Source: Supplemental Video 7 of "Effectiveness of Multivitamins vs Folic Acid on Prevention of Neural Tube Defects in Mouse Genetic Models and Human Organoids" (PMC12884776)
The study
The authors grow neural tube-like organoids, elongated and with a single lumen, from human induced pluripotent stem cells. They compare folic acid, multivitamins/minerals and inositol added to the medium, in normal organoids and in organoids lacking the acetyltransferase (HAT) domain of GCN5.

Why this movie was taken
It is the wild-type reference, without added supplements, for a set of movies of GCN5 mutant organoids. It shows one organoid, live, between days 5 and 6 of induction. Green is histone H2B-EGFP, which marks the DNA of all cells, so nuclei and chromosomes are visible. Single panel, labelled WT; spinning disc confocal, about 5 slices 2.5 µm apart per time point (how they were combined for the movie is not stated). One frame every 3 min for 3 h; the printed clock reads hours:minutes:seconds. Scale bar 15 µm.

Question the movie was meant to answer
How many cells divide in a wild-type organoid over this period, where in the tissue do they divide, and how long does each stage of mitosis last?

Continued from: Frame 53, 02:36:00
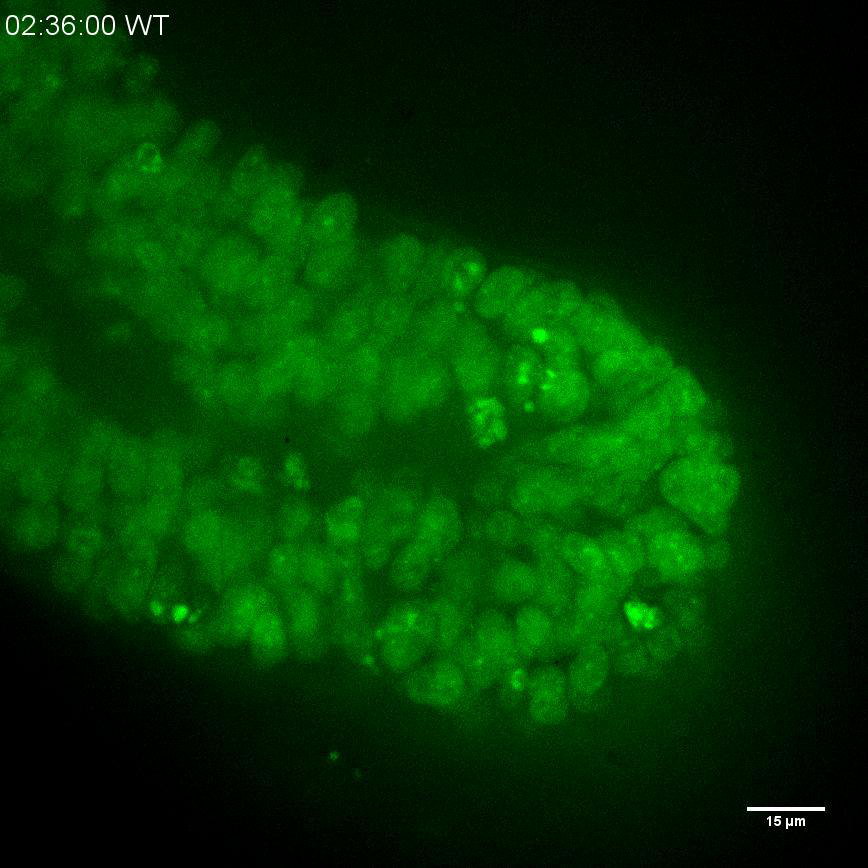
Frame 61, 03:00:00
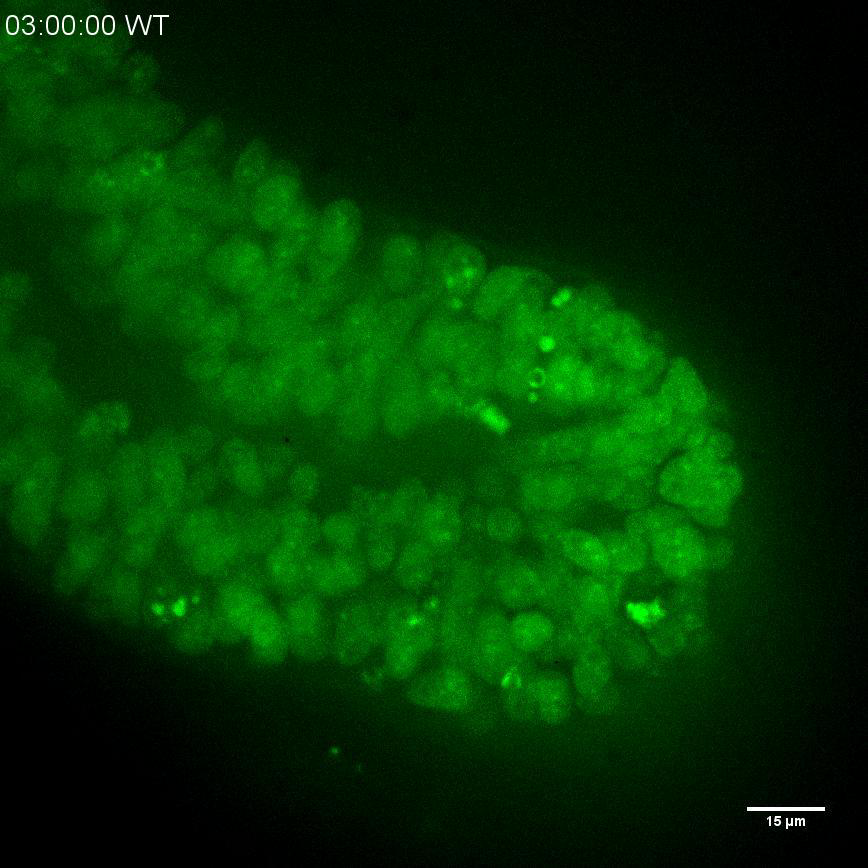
Progenitors are still finishing and starting divisions at the lumen as the movie ends. The late-dividing cell's two chromatin sets stay clumpy until about 02:45, then fade into smooth apical ovals by 03:00. That is again some 15 to 24 min from separation to interphase-like nuclei, so its long metaphase did not noticeably slow exit. The small basal-side ring also softens into a smooth nucleus by about 02:51, as a daughter would.

On the opposite wall, the condensed progenitor keeps an open rosette, about 9 µm wide, through 02:51. With the bar views seen before, this fits a full plate turned face-on. It is then abruptly replaced by a ring about 6 µm wide at 02:54 to 02:57 and a dense short bar at 03:00, the size of one sister set. Anaphase along the viewing axis at about 02:54 is therefore likely, roughly 27 min after the plate first appeared, although the partner is not resolved.

Farther from the tip, chromosomes condense from about 02:45 and form a sharp plate at the lumen by 02:57, perpendicular to it, which becomes a dimmer crescent at 03:00, through tilting or anaphase.

The beads shift basally, one appearing hollow, and the tip clump never divides in three hours. Both remain probable cell deaths, excluded from the mitotic count.

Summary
The organoid wall is a cycling neuroepithelium around one lumen, in which most progenitors condense their chromosomes and divide beside the lumen. At the start, several sister chromatin sets, near the tip and farther along both walls, were finishing telophase, followed by a brief lull. From about 00:27 a cohort entered mitosis; by 00:42 plates stood at or near the lumen, and some turned sharply, probably as spindles oriented. Four cells entered anaphase between 00:54 and 01:03, and most of their visible daughters had smoothed into interphase-like ovals by 01:15 to 01:27. A mid-wall cell separated its chromatin at 01:21, about 20 µm from the visible lumen. A cell far from the tip formed its plate at 02:00 and separated at 02:18; another formed its plate at 01:51, waited, and separated at 02:36. Other cells were still condensed at the lumen at 03:00. Mitoses were therefore spread over the three hours. Alongside them, beads present from the first frame regrouped within the wall and a clump at the tip persisted without dividing, consistent with cell death.

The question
Partly answered. Seven divisions showed two separating sets (two at 00:54, then 00:57, 01:03, 01:21, 02:18, 02:36). Three more are probable because a plate or condensed ring 9 to 10 µm wide gave way to a single set of about 6 µm: near the tip (02:03 to 02:12), near the basal edge (about 02:30) and at the lumen (about 02:54). At least two pairs were already in telophase at the start, and several plates left view unresolved. Five of the seven were at the lumen, one about 10 µm deeper and one mid-wall. Visible condensation to metaphase took roughly 9 to 12 min (00:27 to 00:42; 01:39 to 01:51), metaphase about 15 to 20 min in five cells, perhaps 27 min in two and 40 to 45 min in one, separation 3 to 6 min, and separation to interphase-like nuclei about 12 to 24 min. The thin stack loses cells, so the count is a minimum and the durations rest on few cells.

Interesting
1. Metaphase length varied at least twofold between cells, yet the slow one exited normally. Late chromosome attachment or spindle positioning could cause this; light stress is also possible. The delay is fairly certain, its cause unknown. Imaging kinetochores and spindle poles, with brief checkpoint (MPS1) inhibition, would separate these.

2. One cell divided mid-wall, and another probably did near the basal edge. They could be early basal-type progenitors, as in zebrafish spinal cord, where a small population divides after losing apical contact (PMC5356445), nuclei that failed to reach the lumen, or cells beside a lumen fold outside the slices. I am fairly confident of the mid-wall division, less of the basal one, and not of either identity. Deeper stacks with a membrane marker and ZO-1, then TBR2 and SOX2 staining, would test this.

3. The tip clump stayed condensed for three hours, and beads persisted within the wall. Death with slow clearance seems likely, perhaps with neighbours engulfing fragments; mitotic arrest remains possible for the clump. A live caspase-3 reporter, phospho-H3 staining and mosaic membrane labelling would distinguish these.

